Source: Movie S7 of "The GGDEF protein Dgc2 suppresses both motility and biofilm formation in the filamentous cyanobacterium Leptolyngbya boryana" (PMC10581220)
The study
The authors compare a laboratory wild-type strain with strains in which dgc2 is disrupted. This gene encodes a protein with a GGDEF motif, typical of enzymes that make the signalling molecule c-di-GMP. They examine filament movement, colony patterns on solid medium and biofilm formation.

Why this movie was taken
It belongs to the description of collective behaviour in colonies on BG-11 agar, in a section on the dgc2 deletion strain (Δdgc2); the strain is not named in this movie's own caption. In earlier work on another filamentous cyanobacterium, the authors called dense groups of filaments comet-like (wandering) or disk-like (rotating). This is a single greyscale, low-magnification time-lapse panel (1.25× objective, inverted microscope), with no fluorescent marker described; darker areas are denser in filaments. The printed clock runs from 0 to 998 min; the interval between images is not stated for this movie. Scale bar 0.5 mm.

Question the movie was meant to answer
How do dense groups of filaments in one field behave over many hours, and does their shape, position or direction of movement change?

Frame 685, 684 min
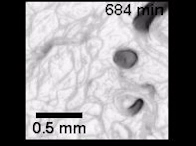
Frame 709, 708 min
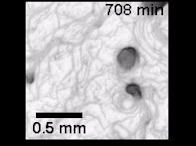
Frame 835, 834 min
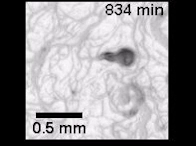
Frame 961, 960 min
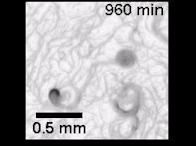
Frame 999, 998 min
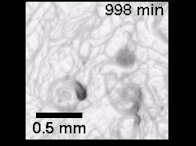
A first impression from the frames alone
A rotating disk splits into a moving comet and a residue that keeps its site and outline but not its rotation. Frames: a dense sector runs off the upper left rim from about 816 min, forms an arm by 834 min and is separate by 876 min. The remaining disk stays at about 0.19-0.20 mm, loses about three-fifths of its darkness by 906 min, and shows no turning after about 860 min. This separates two properties usually treated as one: a stable round boundary and circulation. Inference: the outgoing sector may take most of the filaments that share a polarity, leaving a mixed-direction, stalled or settled residue. A round group that stays round without circulating also needs something to hold it, such as slime, adhesion or a worn groove. Settling would be notable if, as Movie S3 suggests, these filaments lack Dgc2.

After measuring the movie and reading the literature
Rotating disk sheds a comet, then stops turning
In one movie, a spinning disk of gliding bacterial filaments throws off part of itself as a moving group and leaves a smaller, paler round patch with no detectable turning, which the source paper already describes and plots.

Not tested: why the patch stops, filament polarity, and what lies beneath it; 1.25x imaging cannot show these.

The first reader saw a long-lived rotating disk send out a comet and leave a paler round patch that no longer turns. That is real, as one event. A tail appears by 822 min, becomes an arm by about 840 and is free by about 875. Background is steady and no frames repeat. The patch loses 60% of its integrated darkness by 910 min, then holds. One correction: it keeps its place and its own outline, not the parent's. Diameter drops from about 290 to about 215 um.

Rotation, from the angular shift of internal texture, falls to within 0.6 deg/min of zero by 868 min, and the texture then persists (r=0.79 over 50 min, against 0.07 over 20 min while turning). An injection test sets the limit: movement carried by less than 2-3 grey levels of texture, or slower than about 2 deg/min, would be missed, and a weak 1 deg/min fit remains.

Losing the comet is not the whole story. This disk had slowed from 17.7 to 6.8 deg/min before the split. In Movie S3, 7 of 9 disks with measurable rotation, this one included, also slowed over hours; one was erratic, one uninterpretable, and nine more gave too little signal. Some grew, which may explain part. Slowing is not stopping: the authors' Fig. S8 still counts 15 counter-clockwise disks turning at 900 min. A progressive stall, with the outer sector peeling from a nearly stopped centre, is my inference. Polarity sorting is neither shown nor excluded; no counter-moving band is seen before the split.

The event repeats clearly in S6B and probably in S6C, of two other collapsing disks; S6A, which does not collapse, keeps turning. S7 is a crop of S3B, labelled delta-dgc2.

The source paper already reports it: edge cells left as a comet and the centre 'continued rotating for a while but stopped after ~30 min', plotted in Fig. S9B; Fig. S9A gives an independent case, and Fig. S6E shows what looks like the same split. The nearest outside case is Paenibacillus NAIST15-1, whose vortices slow to static round colonies. What is left as new is a set of speed, size and darkness curves, and a tentative trend of slowing that I did not find in the text. Interest is low.

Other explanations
1. Polarity sorting leaves a mixed, stalled core (first reader's inference). For: a mixed core would have no net circulation. Against: before the split one common direction and no counter-moving band, and slowing began hours earlier. About 15%; not testable here.
2. Perturbation by comet collisions and unbalanced angular velocity (authors). For: outer-ring angular SD rises to 22 just before ejection. Against: last collision they cite is at 400 min. About 40% as trigger of ejection; compatible with the best reading.
3. Residue still circulates slowly or too faintly to see. For: weak 1.0 deg/min fit; sensitivity limit of 2-3 grey levels. Against: visible texture persists for 50 min. About 10%.
4. Focus or illumination artefact. Against: steady background, neighbours still sharp. Under 2%.
5. A slime or groove wall is needed to keep it round. Not required, since a stopped heap stays where it stops (inference); EPS is shown for the strain, not under the residue. Untested.
6. Slowing merely reflects growth at constant gliding speed. Against for this disk: diameter steady near 290 um and C6 slows at constant size; B3, C3 and D5 do grow (306 to 441, 469 to 557, 235 to 343 um), which could explain part.

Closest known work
PMC10581220 (opened; source): the same event in text and Fig. S9B. Left as new: speed, size and darkness curves.
PMC5072692 (Paenibacillus sp. NAIST15-1; opened), nearest outside the source: vortex rotation speed 'gradually decreased until static colonies were formed', round in shape. Same: a round cluster that outlives rotation after gradual slowing. Differs: flagellar swarming bacterium, no comet shed in the passages read.
PMC8365994 (Pseudanabaena NIES-4403; opened): comets and disks, disks turning for days, a collision that collapses a disk to a comet; no stopped round residue in the passages read.
PMC12286601 and PMC12956854: listed by search, not opened; single-filament context.

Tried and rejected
Duplicate frames and background drift: negative. Plain angular lag in Movie S3 was biased to zero by static texture; redone with it removed. Injection tests added: most S3 disks need 2-5 grey levels for detection, and D3, D2 and D4 need more; the S7 residue needs 2-3. Against my reading: weak 1.0 deg/min fit in the residue; D1 and B4 erratic; B5 mixed in sign; D5 and D3 have low coherence (0.3-0.5) in several windows; B3, C3 and D5 grow; the remaining S3 disks gave too little signal, C4 and C2 only one usable window; Fig. S8. My earlier claims that at least six other disks lose rotation and that stopping is a usual fate are withdrawn in favour of 6 of 8 other measurable disks slowing. Polarity and groove ideas could not be tested.

